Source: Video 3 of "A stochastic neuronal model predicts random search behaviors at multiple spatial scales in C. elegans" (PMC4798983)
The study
The authors track single worms crawling on food-free agar at high spatial resolution, measure their velocity along their own track, and use it to build a model of how the nervous system controls locomotion and search.

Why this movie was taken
It is one of four example clips illustrating changes of locomotory state. It shows one adult hermaphrodite, presumably wild type (N2; the caption does not give the genotype), on a bare agar plate. There is no fluorescent marker. The dark spot at mid-body is ink (about 40 µm wide) painted on for tracking. A motorised stage moves continuously to keep the spot near the centre, so movement must be judged against the background: the white streaks are pieces of the worm's earlier track. Text at upper left gives the behavioural state assigned by the authors. The event is shown at normal speed and again slowed about 5-fold (marked at upper right). Recording was at about 30 frames per second; many frames in the file are repeats. No clock or scale bar.

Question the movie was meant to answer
How does the worm's movement relative to the agar change over the clip, and when?

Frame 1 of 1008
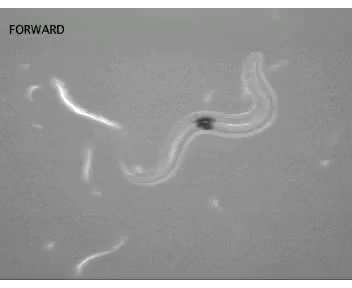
The animal is an adult hermaphrodite lying on its side and crawling by dorsoventral bending, which needs only a small circuit. From other work, body-wall muscles along the dorsal and ventral sides pull on a pressurised, elastic body. Cholinergic motor neurons contract one side while GABAergic neurons relax the other. B-type motor neurons, which sense bending of neighbouring body regions, pass the wave from head to tail in forward crawling, and A-type neurons drive the reverse wave. Premotor interneurons bias the choice, chiefly AVB and PVC for forward and AVA, AVD and AVE for backward. Because the surface film resists sideways slip, a travelling bend pushes the worm along its own track, and reversing the wave reverses its velocity. Without food, switching between these states shapes the search, and the clip tests how and when one such switch unfolds.

Here the authors score the worm as forward. It holds an S-shaped posture with alternating bends, as expected of a crawling wave. The finely tapered end is probably the tail and the blunter end the head, and older track segments lie mostly on the tail side, which fits headward travel. A single frame cannot show speed or wave direction, so the forward state rests on the label for now.

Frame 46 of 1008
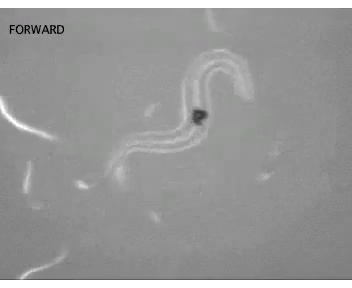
The worm is crawling forward, so the label no longer has to carry that claim. Against the agar marks, the ink spot advances about five of its own widths along its track toward the blunt end at a fairly steady pace, confirming that end as the head.

The bend that lay ahead of the spot now sits just behind it, yet it has stayed almost fixed on the agar: the body slides through its own curve, and the spot turns the corner as it passes. A wave travelling tailward at nearly the speed of advance does this, with little sideways slip. The head meanwhile swings over to the opposite side and deepens into a new bend, which supplies the next wave.

Underneath, head motor circuits probably start each bend, and B-type motor neurons with AVB drive pass it back. Neither is visible here, and nothing yet shows slowing or a switch toward reversal.

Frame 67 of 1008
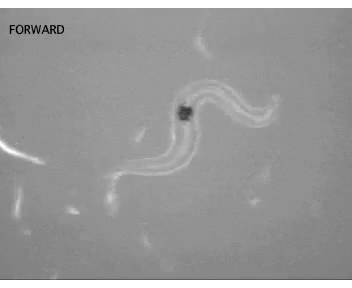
The worm stays in forward crawling, and its head has just begun the next half-cycle of bending. At the start the anterior end was curled into one deep bend. It then swings out and recurves the opposite way, so the tip now hooks back and a new counter-bend lies behind it. Muscle contraction in the head and neck has therefore probably switched from one side (dorsal or ventral) to the other. From other work, head motor neurons such as SMD and RMD help drive such switches, but nothing here identifies them.

Relative to the agar marks, the ink spot advances about two of its widths, at roughly four-fifths of its earlier pace. The spot leaves the bend behind it and nears the one ahead, while both bends stay almost fixed on the agar. Each is thus still passing tailward along the body with little slip, and the tail is drawn along behind. The dip coincides with the head's change of side, so it may be ordinary variation within the crawling cycle; a small early fall in AVB and B-type drive would look the same.

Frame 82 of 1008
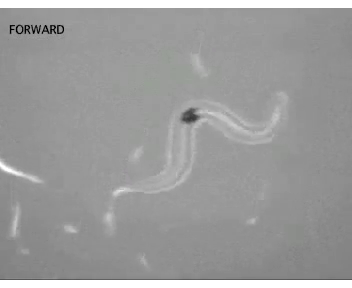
The worm is still labelled and moving forward, but its advance is now fading, a clearer hint that forward drive is weakening. Against the agar marks the ink spot gains only a little over one of its widths, and its pace drops by about a third in the second half. The head keeps pushing out and extending its new bend, also more slowly by the end, and the tail, after being drawn in, barely moves away from the track behind it. Slowing along the whole length suggests that the travelling wave itself is slowing rather than one region slipping, and the worm keeps its S-shape.

A worm this small has almost no momentum, so its speed follows wave propagation almost immediately. Probably AVB and B-type neurons are driving the wave less, possibly as AVA-led backward circuits gain influence; from other work, the two systems oppose each other. A brief fluctuation in ordinary crawling would look the same so far, and no backward motion has appeared.

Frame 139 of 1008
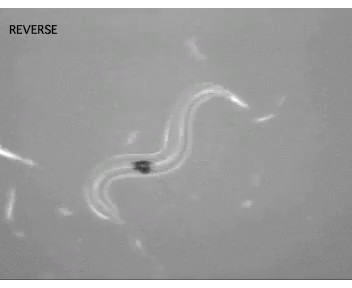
The worm has switched from forward crawling through a brief pause into a sustained reversal, so the slowing noted earlier was the lead-in to a switch rather than a passing fluctuation. At the pause the ink spot holds its place on the agar for about 12 frames (roughly 0.4 s if this pass runs at the recorded rate) while the head still swings out and unhooks, its tip travelling more than one and a half spot widths. Midbody propulsion thus stops before head movement does. The spot then creeps tailward and speeds up over some 40 frames, covering between six and seven of its widths. Near the end it moves about twice as fast as in forward crawling.

The bends again stay nearly fixed on the agar, but the body now slides tail-first through them, so the wave runs from tail to head. The tail curls to start a new bend across its old track, and the withdrawing head leaves a fresh groove. Probably AVA-led interneurons now drive A-type motor neurons while AVB and B-type output falls. The direction flips within a fraction of a second, but backward speed builds more gradually. No trigger is visible, so the switch may be spontaneous.

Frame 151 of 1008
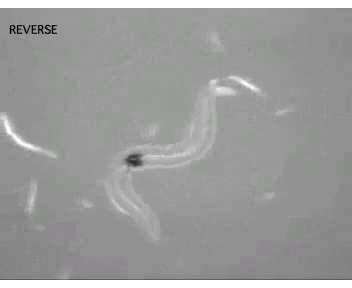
The worm holds its reversal, but its pace has passed its peak and begins to ease, so backward drive is sustained without still building. Against the agar marks the ink spot moves a little over two of its widths tailward, still clearly faster than the earlier forward crawl, and by the end it has lost roughly a fifth of its pace. The spot enters the tail-side bend, yet that bend and the one toward the head stay almost fixed on the agar, so the wave still travels headward with little slip.

The tail straightens out onto fresh agar, and the head pulls out of the foremost bend, leaving a bright groove. The head withdraws without an obvious side-to-side swing, though blur hides its tip. In touch-evoked escape reversals, tyramine released from RIM suppresses head movements through LGC-55 (PMC4562599); that could apply to this untouched worm, but passive following would look similar. Probably AVA keeps A-type motor neurons active while forward drive stays low. No turn appears.

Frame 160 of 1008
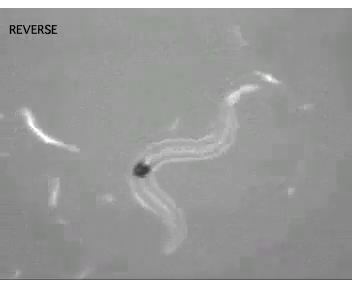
The worm keeps reversing, and its tail has begun the next half-cycle of bending, so the backward wave is being renewed from the rear rather than merely running out. The tail tip, which had pointed along the old arc, now hooks to the opposite side as it pushes back. Contraction in the posterior muscles has therefore probably switched between dorsal and ventral sides, much as the head did during forward crawling. Posterior A-type motor neurons are good candidates: in other work A-type neurons generate rhythm themselves, with AVA adjusting their output (PMC5780044), though neither is visible here.

Relative to the agar marks, the ink spot travels a little over one of its widths tailward, about a quarter slower than in the last interval yet still faster than forward crawling. It now rounds the bend it had entered, and that bend stays almost fixed, so slip remains small. The head withdraws along the body's path, lengthening the groove it leaves behind, still without a clear side-to-side swing. In other work, reversal speed rises with the rhythm of A-type neurons (PMC5780044), so their rhythm may have slowed a little. No turn appears.

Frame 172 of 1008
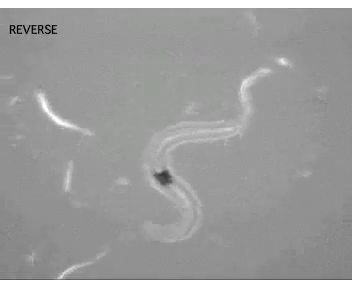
The worm sustains its reversal, and the new posterior half-cycle grows from a small hook into a full bend, supplying the wave that keeps pushing the body backward. The tail curls further toward the same side and its tip sweeps onto agar beyond the body's existing curve, so muscle there is probably still contracting under posterior A-type drive. Passive trailing is unlikely, because the tail now leads.

Against the agar marks, the ink spot travels about one and a half of its widths tailward, at roughly the same pace as before. It leaves the apex of the bend it was rounding, and that bend and the next one tailward barely shift on the agar. The head has now pulled out of the foremost curve, whose shape survives as a narrow, bright groove, so the anterior body slid along its path with little sideways slip. Backward drive thus appears maintained, probably by continuing AVA activity, and no head-led turn is visible.

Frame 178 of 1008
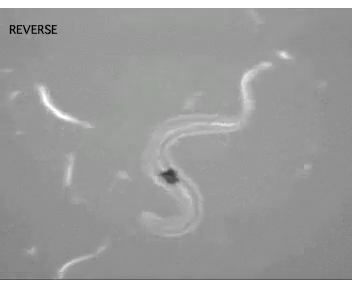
The worm keeps reversing, with the posterior bend still developing and the rest of the body following it through nearly fixed curves. Against the agar marks, the ink spot travels about three-quarters of its own width tailward. It is now on the segment between two bends, heading into the next bend toward the tail. So short an interval is a poor measure of speed, so it does not establish slowing.

The tail tip pushes a little farther out and curls slightly more toward the same side, so posterior muscle on the inside of that bend is probably still contracting, with no sign yet of the next dorsal-ventral switch. Anteriorly, the head probably draws farther back along the body's path, since the bright groove now reaches into the straighter stretch behind the foremost curve, although the tip is hard to resolve. These movements fit continued A-type motor drive under AVA, and no head-led turn is visible.

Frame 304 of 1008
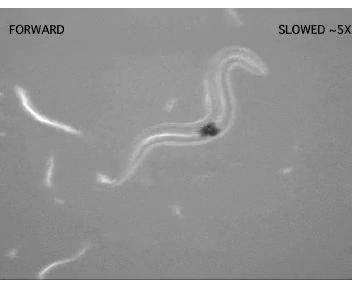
The worm has not visibly switched back from reversal to forward crawling. The clip has restarted as a slowed replay, showing the same agar patch during forward movement before the reversal. The grooves later left by the withdrawing head are absent, and the body lies along much of that route. How the first-pass reversal ended therefore remains unseen.

During this forward stretch, the ink spot moves about three of its widths headward, at a fairly even pace that matches the original crawl once slowing is allowed for. It approaches the bend ahead, which stays almost fixed on the agar, and the tail slides along its curve, uncovering a bright mark beside it. Meanwhile, the nearly extended head curls over to one side and deepens its bend. Head muscles have probably just contracted on that side, starting the next wave, while B-type motor neurons with AVB pass existing bends tailward. No slowing appears yet, so forward drive is apparently intact at this stage.

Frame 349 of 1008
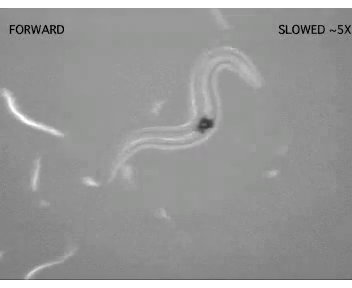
The worm is still in the forward state, and its body-wide wave keeps running tailward with little slip. Against the agar marks the ink spot gains about one of its own widths, fairly evenly. Once the slowing is allowed for, this is close to the earlier forward pace, so the fade before the reversal has not clearly begun in the replay.

The spot is now rounding the bend it was approaching, while that bend stays almost fixed on the agar. The tail advances by a similar distance, pulling clear of the bright mark it had touched. Head, midbody and tail thus move as one coordinated wave. The head also pushes on around its curve, its tip pointing farther back toward the body, so neck muscle on the inner side is probably still contracting and has not yet handed over to the opposite side. B-type motor neurons under AVB probably still carry the bends tailward; nothing visible suggests that AVA-led circuits have gained influence.

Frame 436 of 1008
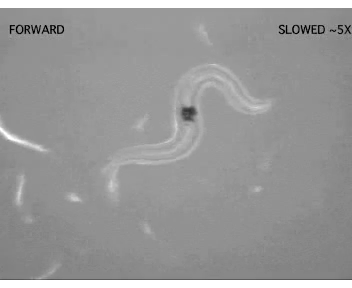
The worm is still crawling forward, and its head now makes the dorsal-ventral switch that had not come in the last interval. Neck curvature first deepens a little more. The head then swings outward and its tip recurves the opposite way, leaving a shallow counter-bend behind the established one. Contraction has therefore probably passed from the muscles inside the old curve to those on the opposite side, seeding the next wave. This looks like the same switch seen on the first pass, shortly before the worm slowed.

Against the agar marks, the ink spot gains about two of its widths headward, but its pace drops by about a quarter as the head changes sides and stays lower to the end. The spot leaves one bend and runs toward the next, while both stay almost fixed on the agar and the tail follows. The first pass shows the same dip at this point. Propulsion continues without a break, so the switch may simply be ordinary rhythm with a pace change attached, though a first small loss of AVB and B-type drive cannot be excluded.

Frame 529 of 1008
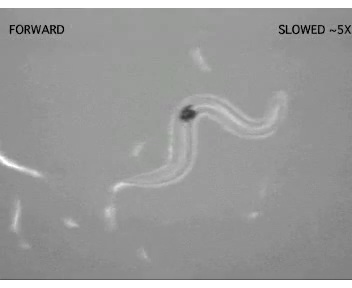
The worm still crawls forward at the reduced pace it took on during the head switch, and that switch grows into a full half-cycle. The shallow counter-bend deepens as the tip swings out and turns sharply to the new side, so head and neck muscle there is probably still contracting. The curve behind it stays almost fixed on the agar.

Against the agar marks, the ink spot advances about one and three-quarters of its widths. Its pace is steady for most of the interval, at about three-quarters of the early crawl, then eases in the last few frames as the fade seen on the first pass begins. The spot enters the bend ahead: midbody curvature takes on what the more anterior body had, as expected if B-type motor neurons relay bending tailward. That bend flattens slightly, suggesting a little sideways slip, while the tail slides forward away from the bright mark behind it. Forward drive is probably weakening at the end, with no change in posture yet to show growing AVA influence.

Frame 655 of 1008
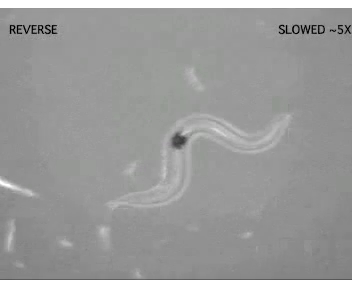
The worm goes from forward crawling through a real pause into reversal, and the slowed replay separates the steps. Against the agar marks the ink spot gains about a third of its width headward, at a fading pace, then stops within a few recorded frames. It holds its place for about 50 slowed frames, roughly a third of a second at the recorded rate. During this pause the head swings outward and unbends, its tip travelling about one and a half spot widths and tending toward the opposite side. The head then stops too. The spot next moves tailward by nearly one width as the head withdraws at a similar rate, while the tail tip backs up less.

Head muscles thus seem able to change sides without midbody propulsion, consistent with partly separate head and body motor circuits; in other work, head and posterior body rhythms can be uncoupled (PMC5780042). The body keeps its S-shape throughout, so this is probably not full muscle relaxation. AVB and B-type drive has probably fallen before AVA and A-type drive dominates, although near-balance between the two systems would also hold the wave still. No external trigger is visible.

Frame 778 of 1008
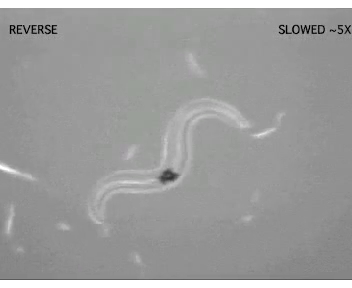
The worm has moved from starting the reversal into full backward crawling, with the tail now supplying new bends. Against the agar marks, the ink spot travels about four of its widths tailward and speeds up along the way, from about the forward pace in this replay to more than one and a half times it. The spot slides out of one bend, along the straighter segment and into the next, while both bends stay almost fixed on the agar.

The tail, which lagged at onset, first extends outward, then bends to the opposite side. Posterior muscle contraction has probably switched between dorsal and ventral sides, with AVA-driven A-type motor neurons relaying the bend headward.

The head withdraws without a large side swing, leaving a hooked groove that preserves its last forward counter-bend. By the end its tip sits slightly off that groove, from either a little slip or slight unbending. The direction of the wave flipped quickly, but its speed is still building, so the choice of direction may be switch-like while the strength or rhythm of A-type drive rises gradually.

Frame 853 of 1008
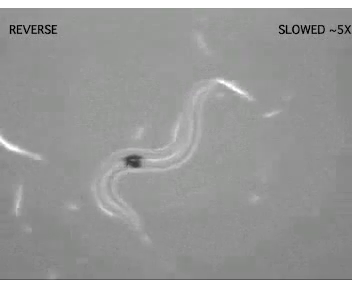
The worm keeps reversing and reaches the fastest pace of this reversal, about twice the forward crawl, before easing slightly, so backward drive has peaked. Against the agar marks, the ink spot travels a little over three of its widths tailward, leaving one bend, crossing the straighter segment and starting into the next. These bends stay nearly fixed on the agar while the body slides through them.

The tail completes the half-cycle it had begun: it first curls into a full bend, then straightens as it pushes onto new agar. Posterior muscle on the inner side has probably relaxed at the tip, while A-type motor neurons pass the established bend headward under AVA.

The head withdraws around the foremost curve without a visible side swing, leaving its path as a bright groove. Beside the neck, one edge of the track is also exposed, probably mainly because thinner anterior body now occupies a furrow made by the wider body, though slight slip could contribute. No turn appears.

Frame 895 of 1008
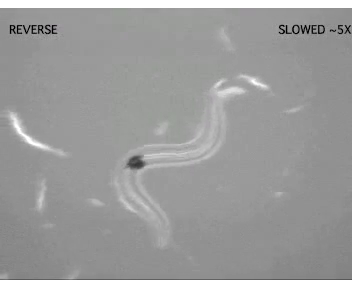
The worm keeps its reversal going, and its tail now begins the next half-cycle of bending, so posterior drive is still renewing the wave. The hind end had been straightening along a diagonal path; it now turns toward the opposite side as it pushes onto new agar. Posterior contraction has therefore probably switched between dorsal and ventral muscles again, with A-type motor neurons driving it under AVA. The finest part of the tail is too faint to follow.

Against the agar marks, the ink spot moves nearly one and a half of its widths tailward, about a fifth slower than in the last interval, and enters the next bend, which stays nearly fixed. The head withdraws around the foremost curve, leaving bright track edges without a clear side swing. The wave is intact while its speed falls, so the backward rhythm has probably slowed rather than broken up.

The exposed edge beside the neck disappears as the body settles against it, so slight sideways slip now explains it better than a thinner anterior body. No turn appears.

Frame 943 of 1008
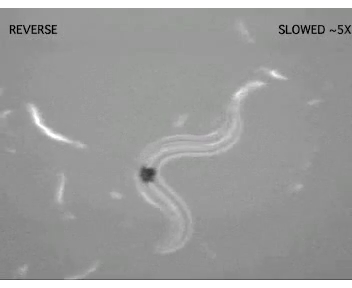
The worm sustains its reversal, and the half-cycle that began in the tail has grown into a full bend, so the posterior body is still renewing the headward wave. The tail tip, which had pointed along the diagonal, progressively hooks back to the side it had started to turn toward. Muscle inside that curve is probably still contracting under A-type motor neurons, with GABAergic inhibition relaxing the opposite side.

Against the agar marks, the ink spot moves about one and a quarter of its widths tailward at an even pace, close to that of the last interval. It now lies near the apex of the bend it had entered. That bend shifts only slightly, so body curvature continues to travel headward with little slip. The head draws back by about one spot width, lengthening its groove without a clear side swing. AVA-led drive therefore probably remains dominant, and nothing yet signals the reversal's end or a turn.

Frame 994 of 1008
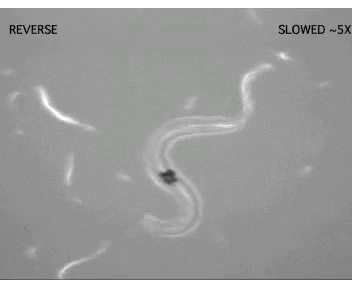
The worm keeps reversing at an even pace, below its peak but still faster than forward crawling, and the tail is still deepening the bend that feeds the headward wave. The tail end pushes onto new agar and curls round into a deep hook, its tip now turned back alongside the body. Muscle on the inner side is therefore probably still contracting under A-type drive, with no hand-over to the opposite side yet.

Against the agar marks, the spot moves about one and a half of its widths tailward, fairly evenly. It leaves the apex of its bend for the straighter stretch beyond, while the bends on both sides stay nearly fixed, so slip remains small. The head withdraws around the foremost curve, which now survives as an empty bright groove.

The anterior body only follows this path, with no deep head bend of the kind that begins an omega turn. AVA-led drive probably still dominates, and with the clip almost over, how the reversal ends remains unseen.

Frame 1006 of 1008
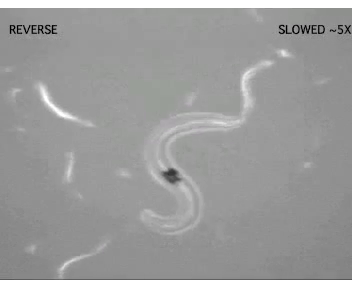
The worm is still reversing as the clip ends, with its headward wave intact. Against the agar marks, the ink spot slips tailward by only about a quarter of its width along the straighter stretch between two nearly fixed bends. So short an interval, with repeated frames, cannot show whether the pace changed. The tail tip hooks very slightly farther toward the body, so muscle on the inner side is probably still contracting under A-type drive. Head withdrawal is too small to resolve, and no head swing or turn begins.

Overall, the worm goes from forward crawling through a brief pause to a sustained reversal, which builds to about twice the forward pace and then eases while remaining faster than the forward crawl. The wave changes direction while the S-shape persists, which fits a shift in control from AVB and B-type neurons to AVA and A-type neurons better than loss of muscle tone. Neural activity itself is not seen, and the trigger and the reversal's end remain unknown.

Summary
The worm crawls by sending dorsoventral bends along its body. Surface resistance limits sideways slip, so the body slides through nearly fixed curves and the wave's direction sets its velocity. At normal speed, the worm moves headward, about a fifth more slowly after its head changes sides near frame 47, and fades from about 75. It stands still from about 83 to 95, then moves tail-first, speeding up to about twice the forward pace near 135–140 and easing to about one and a third times it by 151–178. A replay from frame 179, about 4.7 times slower, repeats this: forward to about 560, still to about 612, then reversal, fastest near 810–840 and slower to the end. New bends begin at the head in forward crawling and at the tail once reversal is established.

From other work, AVB and B-type motor neurons promote forward waves, and AVA and A-type neurons promote backward ones. The switch probably reflects a shift between these systems, but no neural activity is visible. The clip has no clock, so times are frame numbers.

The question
The movie answers the question clearly for this one event. Relative to the agar, the worm goes from forward movement through a near-zero pause to sustained reversal. The authors' labels change to pause at frames 83–85 and to reverse at 97–99 (559–561 and 627–629 in the replay). The spot itself turns tailward slightly earlier, near 95 (about 612). The stop is fairly abrupt, whereas backward speed builds over about 40 normal-speed frames, more than three times the length of the pause, and then falls by about a third.

The pause lasts about 11–12 recorded frames, or 0.4 s if the first pass runs at 30 frames per second. The trigger and the end of the reversal are not shown, and both passes are the same event.

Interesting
1. The head swings outward by about one and a half spot widths while the midbody holds still (559–591; also 83–91). Head and body motor circuits may stop separately; the authors' forward-pause-forward clip also shows the head bending while the body is paused. I am confident of the movement, moderately of the interpretation, since passive unbending is possible. Test: curvature maps with calcium imaging of SMD, RMD and B-type neurons during pauses.

2. Direction flips quickly, but backward speed rises gradually, peaks and eases (95–178; also 612–1006). The choice of direction and the vigour of the wave may be set separately; in other work reversal speed rises with A-type rhythm (PMC5780044). I am confident of the speed profile, which both passes of this event show, but it comes from one point on one animal. Test: whole-body wave speed with AVA and A-type calcium imaging over many reversals.

3. The ink spot and head move tailward before the tail tip backs up as far (612–655). Reversal may start in the midbody, or the tail's bend may simply absorb the first displacement. Confidence is low to moderate from one event with a faint tail tip. Test: segment-by-segment velocity, plus silencing anterior or posterior A-type neurons.

4. Reversal lacks clear head swings (139–1006). RIM tyramine suppresses head movements in touch-evoked escape (PMC4562599), but this worm was not seen to be touched, and passive following in the groove would look similar. Confidence is low because the tip blurs. Test: spontaneous reversals in *tdc-1* and *lgc-55* mutants.

